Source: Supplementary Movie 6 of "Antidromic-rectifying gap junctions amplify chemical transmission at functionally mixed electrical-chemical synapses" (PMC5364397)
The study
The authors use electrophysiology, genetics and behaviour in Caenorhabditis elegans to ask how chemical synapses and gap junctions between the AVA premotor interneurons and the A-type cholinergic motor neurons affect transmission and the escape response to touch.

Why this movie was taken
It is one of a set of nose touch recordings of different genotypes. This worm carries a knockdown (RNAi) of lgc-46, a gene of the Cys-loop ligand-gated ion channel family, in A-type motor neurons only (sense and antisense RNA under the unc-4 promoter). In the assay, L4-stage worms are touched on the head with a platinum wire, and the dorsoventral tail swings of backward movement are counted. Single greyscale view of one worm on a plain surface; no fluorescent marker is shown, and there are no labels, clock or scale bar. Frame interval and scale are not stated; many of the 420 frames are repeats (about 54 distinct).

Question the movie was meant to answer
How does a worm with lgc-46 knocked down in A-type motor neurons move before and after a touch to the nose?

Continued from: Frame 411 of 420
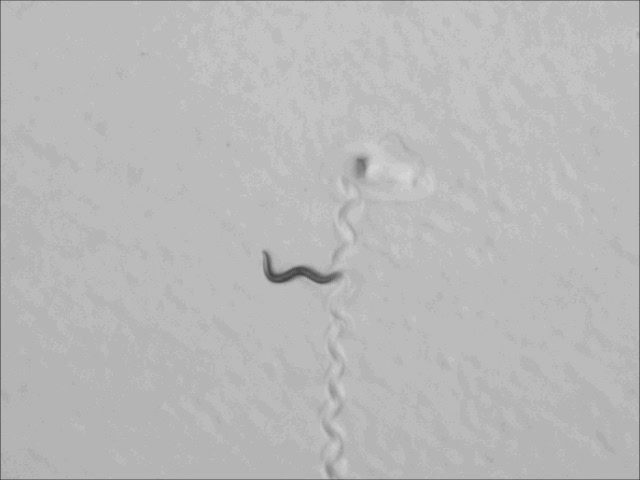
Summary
C. elegans crawls by passing dorsoventral bends along its body. From other work, AVB and B-type motor neurons mainly carry these bends tailward for forward crawling, while AVA and A-type neurons carry them headward for reversal. Times are frame numbers, because the interval is not stated; a new image appears every ten frames, so pace can be compared within the movie.

The worm crawled forward with regular head swings and little slip (frames 31–121). The wire met the nose region by frame 131, and the worm was reversing by frame 141. It backed about 0.8 body length, alternating tail bends, and the bends of its rear half sharpened. By frame 271 the tail had stopped while the head curled deeply. By frame 301 the worm was crawling forward roughly at right angles to its old path. Progress was slow, stalled (frames 311–331), then matched the pre-touch pace by frame 381. At frame 411 it bent its head strongly again. Command probably passed from AVB to AVA and back, but no neural activity was recorded.

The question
Before touch, this lgc-46 knockdown worm crawls forward with a well-coordinated wave (frames 31–121). After touch it reverses promptly, makes about four tail swings, the last incomplete (frames 141–271), then turns and resumes forward crawling (frames 301–411). A-type neurons with lgc-46 knocked down can still support a reversal, but it looks reduced. In the same set of recordings the wild-type worm backs about 1.5 body lengths with six or seven tail swings, two lgc-46 deletion mutants back about 0.6, and a rescued mutant about 1.9. This worm lies between mutant and wild type, as expected if LGC-46 in A-type neurons helps AVA drive the reversal. With one worm per genotype and no measure of knockdown, that is a consistent direction, not proof.

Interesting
First, rear bends sharpen during reversal and the tail leaves its old groove (frames 181–231), yet the wild-type worm bends about as deeply. The difference lies in backward pace and number of swings, not bend depth. This is hard to square with simply losing a presynaptic LGC-46 brake, although other work finds that LGC-46 is an acetylcholine-gated anion channel (PMC9962794) whose loss prolongs release from motor neurons (PMC5102579). How an anion channel could support excitation is open. Moderate confidence in the shorter reversal, low in the mechanism; count swings in blinded knockdown, control and A-type-rescued worms, and record A-type responses to AVA stimulation.

Second, the head curls sharply as the tail stops, and the worm leaves at about a right angle without closing a loop (frames 271–301), whereas the wild-type worm coils its head fully. In other work, longer reversals more often end in omega turns (PMC3614513), so the shallower turn may simply follow from the shorter reversal. Confident in the event, unsure of the link; relate tail swings to turn angle across many worms, and image AVA and turning neurons.

Third, forward crawling restarts slowly, stalls, then recovers (frames 301–381). Lingering AVA activity or the sharp turn itself could hold it back; fresh surface is unlikely, since the worm was already on fresh surface before touch. Confident in the stall, unsure of its cause; record AVA and AVB calcium, and compare spontaneous turns.

